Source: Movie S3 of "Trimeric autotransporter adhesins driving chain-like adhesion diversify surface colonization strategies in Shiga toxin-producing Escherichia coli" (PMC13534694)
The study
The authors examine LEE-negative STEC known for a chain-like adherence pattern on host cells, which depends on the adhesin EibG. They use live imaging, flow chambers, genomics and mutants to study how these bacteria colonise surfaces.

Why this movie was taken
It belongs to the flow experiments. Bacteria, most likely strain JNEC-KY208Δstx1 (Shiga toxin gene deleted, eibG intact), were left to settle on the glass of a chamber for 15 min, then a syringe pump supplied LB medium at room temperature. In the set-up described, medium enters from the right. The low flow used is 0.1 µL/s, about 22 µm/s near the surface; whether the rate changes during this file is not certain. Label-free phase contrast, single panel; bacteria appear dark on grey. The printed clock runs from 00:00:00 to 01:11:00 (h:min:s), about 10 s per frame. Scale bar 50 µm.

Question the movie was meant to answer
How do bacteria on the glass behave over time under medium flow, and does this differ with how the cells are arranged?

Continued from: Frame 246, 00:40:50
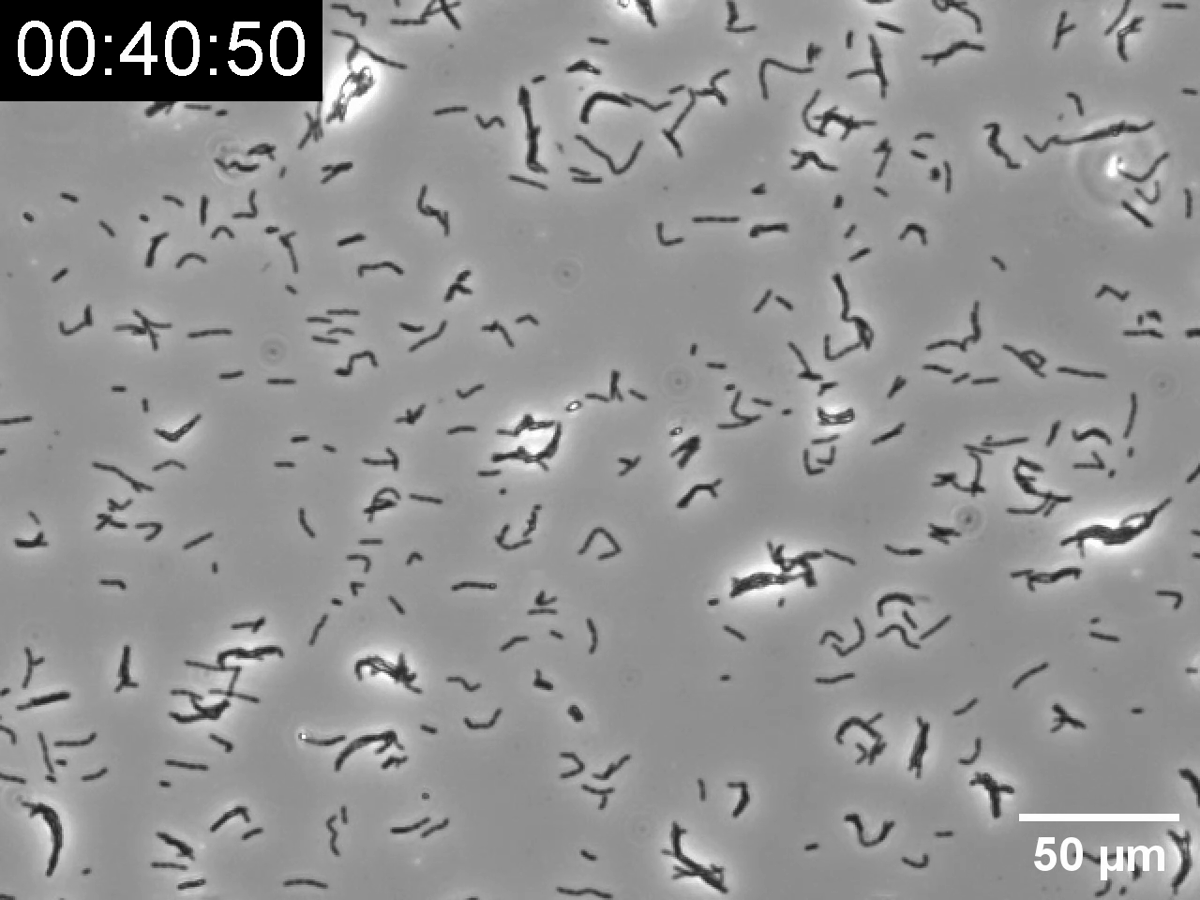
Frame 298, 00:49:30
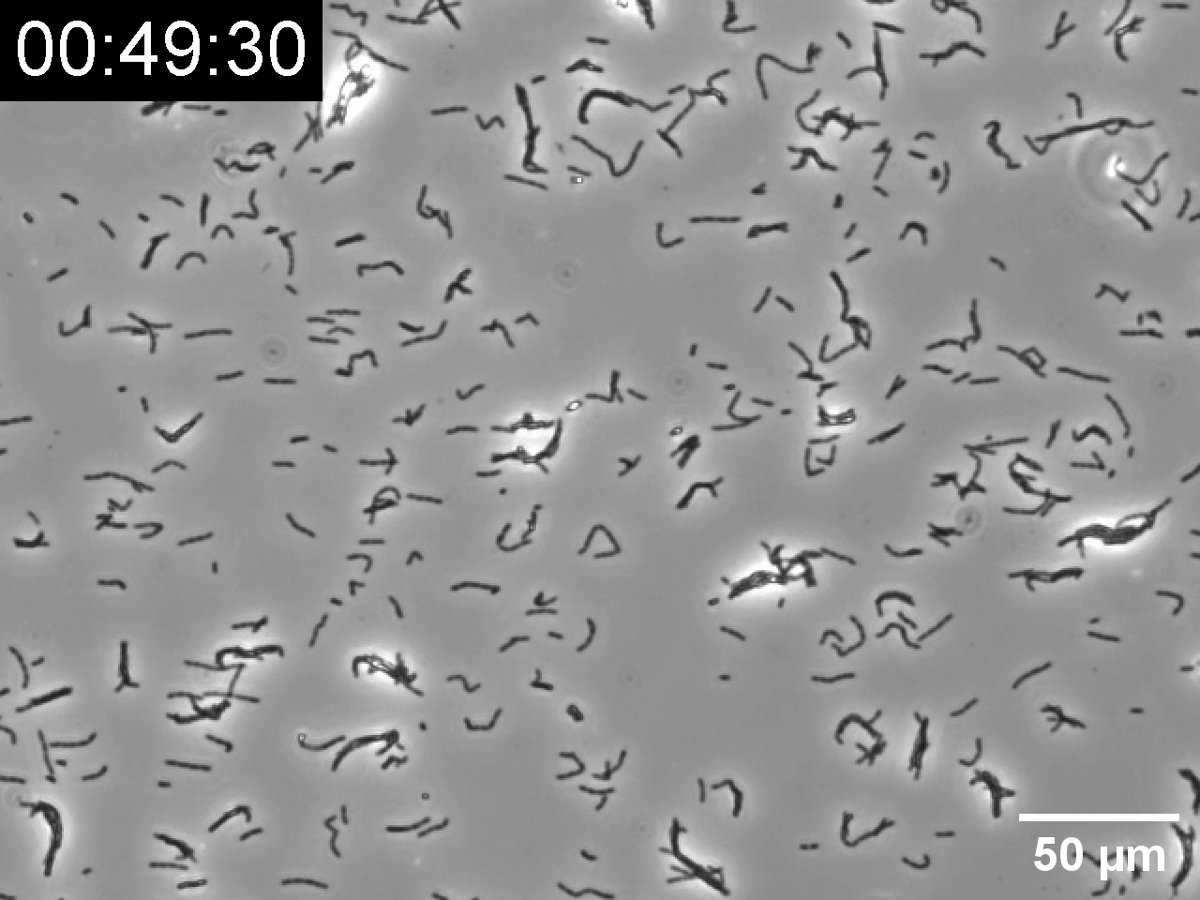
The attached bacteria are being reshaped on the glass by continued growth, with no clear loss and hardly any gain from the stream. Covered area rises by about 7% in under nine minutes, and isolated rods and short chains are now typically nearly 40% longer than after the washout. Chains extend or close on themselves: a bent chain downstream of the large central bundle tightens toward a triangle, the upper strand of the open, haloed bundle looks longer, and some isolated rods bow. With ends held and length increasing, slow elongation and division are the likely cause, although hinge slippage could contribute.

Drag still acts where hold is one-sided. Several steep rods and chain arms, including one isolated rod and one arm of a Y-shaped chain, have swung their free ends downstream while the other end stays put. The upstream half of one short rod below the long crosswise chain becomes a compact bright spot at about 00:46:30 to 00:47:00 and stays so, probably because that cell tipped upright on one pole while its neighbour remained flat. A single contact thus lets a cell rotate without letting it go; whether EibG makes that contact is not tested here.

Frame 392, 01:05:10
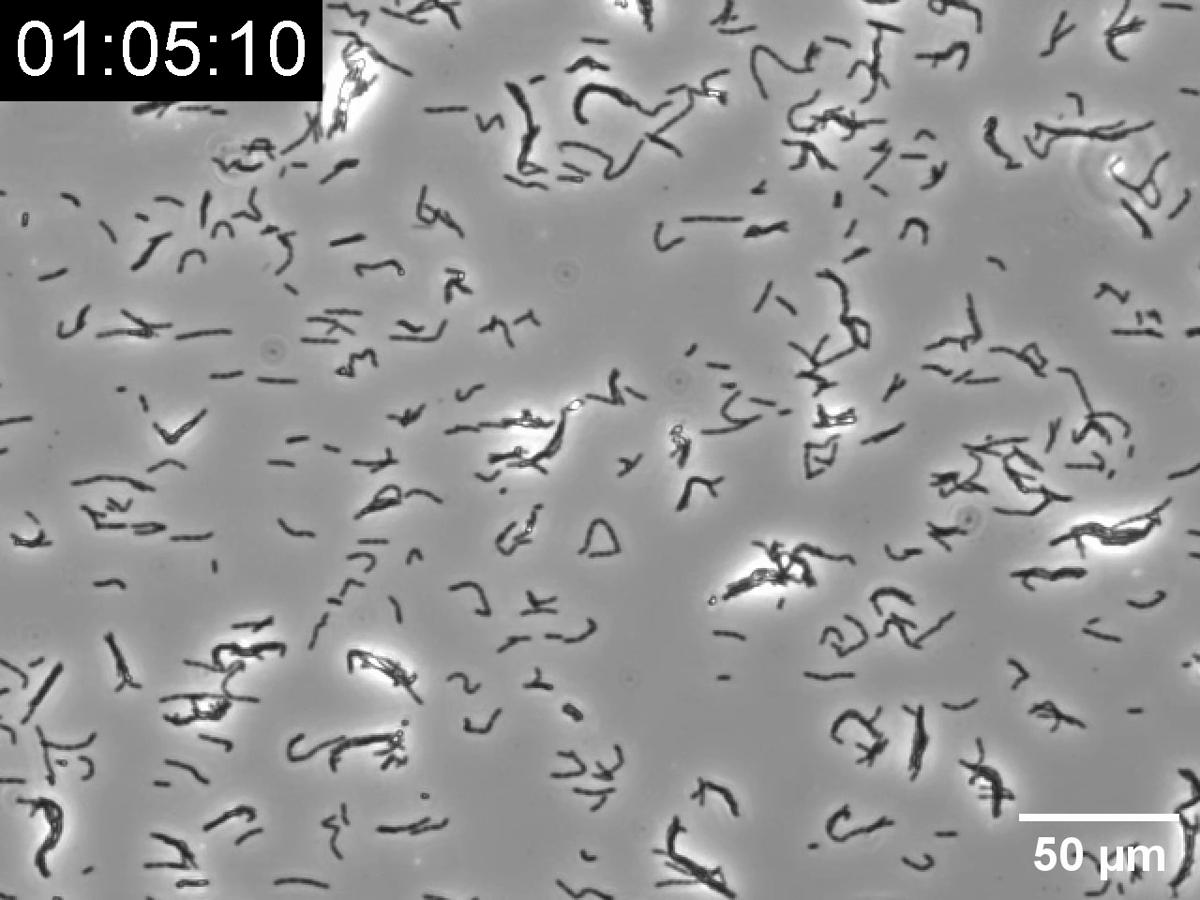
Growth keeps reshaping the attached community at a steady pace while its bacteria stay in place. Covered area rises by about 14%, and isolated rods and short chains are now typically about two-thirds longer than after the washout. The straight rod or chain just downstream of a short thick one extends at both ends from about 16 to 19 µm and almost touches it; several other flow-aligned rods are longer too. Daughters probably stay joined, which would explain why gaps have closed in the open, haloed bundle's upper strand and in several chains. Elongation and division therefore outweigh slippage as the source of the gradual change. Losses remain few.

Lengthening also seems to create new levers for drag. One oblique rod holds its pose until about 01:02:40, then steepens and by 01:03:40 has folded, its upstream arm flipped downstream while its lower end holds; the hinge is probably a division site. A hooked chain downstream of the triangular one starts the same motion between 01:03:40 and 01:05:10, when its free upstream arm turns across the flow. The long chain upstream has likewise swung a segment onto the neighbouring arch, perhaps making a new contact.

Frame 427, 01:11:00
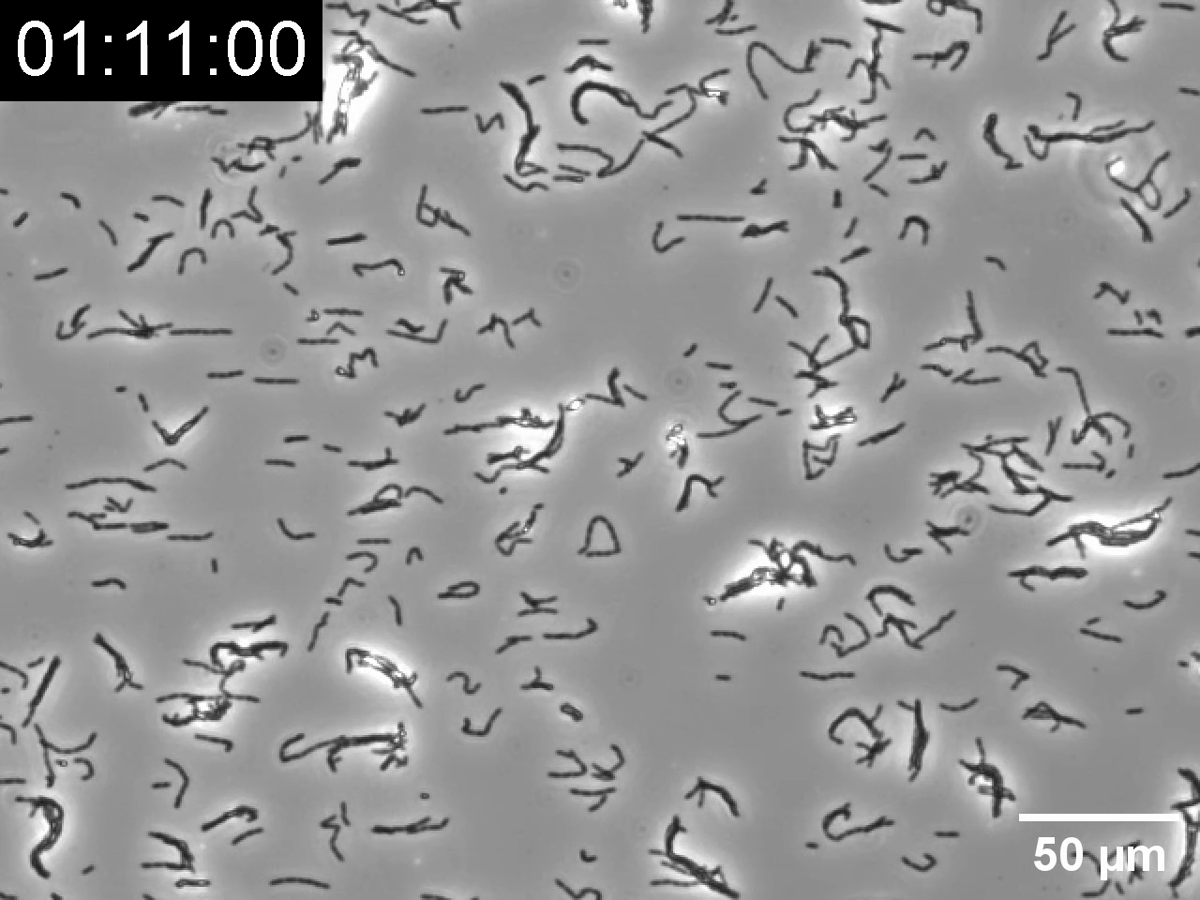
Drag is folding individual chains while the bound community continues to lengthen in place, with almost no loss. An open, hooked chain downstream of the triangular one still has its cross-flow arm free at 01:05:10. By about 01:07:00 that arm has swung downstream beneath the held arm, by 01:08:00 the chain is an open hairpin, and only at about 01:10:00 to 01:10:30 do the two arms meet to close a narrow loop. Flow probably turned a flexible joint between cells, and the touching ends may now adhere to each other, perhaps through EibG. A steep rod elsewhere tilts its upper end downstream, and the upstream end of a flow-aligned rod becomes a compact bright spot at about 01:10:00, probably a cell tipping upright.

The long rod near its thick neighbour reaches about 20 µm, still just short of contact, while elsewhere a short rod and the hooked chain upstream of it grow into one continuous line. Isolated rods are typically about 75% longer than after the washout.

Across the movie, flow removed mostly singles and pairs early, whereas chains and bundles largely stayed, though singles already bound also held. Assembly therefore goes with attachment to glass, but without a mutant EibG's role is not shown here.

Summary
Flow sorts these bacteria by whether they were already bound, then growth and drag rearrange those that remain. Medium is nearly still at first: loose cells drift about 0.1 µm/s, a disturbance crosses at about 00:00:20 to 00:00:50, and drift then speeds up to about 1.5 µm/s by 00:02:00 and beyond what 10 s frames can follow. Loose cells thin from about 00:03:10 and are almost gone by 00:06:30.

About 300 attached objects remain, nearly nine in ten of them in place since clock zero. They then grow steadily: covered area rises by roughly two-thirds from 00:06:30 to the end, doubling in about 80 to 95 min, while losses and arrivals are rare. Cells probably divide with daughters attached, and drag pivots arms held at one end. Adhesion, probably partly through EibG, could keep the community together.

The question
The movie answers this partly. Bacteria respond in two stages: unattached cells wash away, then the remainder stay, lengthen and fold. Arrangement matters: about nine in ten of the largest chains and bundles are fixed during the first three minutes, about half of the short chains and roughly a fifth of pairs, but few singles, and the fixed set survives the washout.

The difference is not absolute. Singles bound from the start mostly hold to the end, and a branched chain drifts past unattached. Most lost cells were never bound, so their loss does not measure bond strength. The rising flow, 10 s sampling and absence of an eibG mutant leave detachment force and mechanism unresolved.

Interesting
First, growth appears to buckle chains. The arched chain bows roughly 8 to 10 µm across the flow over about an hour and ends as a hook; drag along the flow would not readily do this. I am confident of the movement and of growth, moderately of buckling between anchors. Stopping growth under the same flow should abolish it.

Second, cells that attach during flow differ in how long they hold. A flow-aligned rod arriving at about 00:04:20 stays to the end, but three dot-like cells that arrived at about 00:02:10, 00:03:50 and 00:07:10 let go at about 00:30:00, 00:10:20 and 00:12:30. Polar contact may be weaker than contact along the body; three cells make this only a suggestion. An eibG reporter and mutant, imaged faster, would test it.

Third, one-sided hold acts as a hinge. Rods and chains turn downstream around a held end, chains close into loops, and single cells tip upright, yet they rarely leave. In other work EibG and its relative EibD sit mainly at cell poles (PMC12511318), which could provide such pivots, but this movie does not show it. Labelled EibG with confocal imaging would decide.

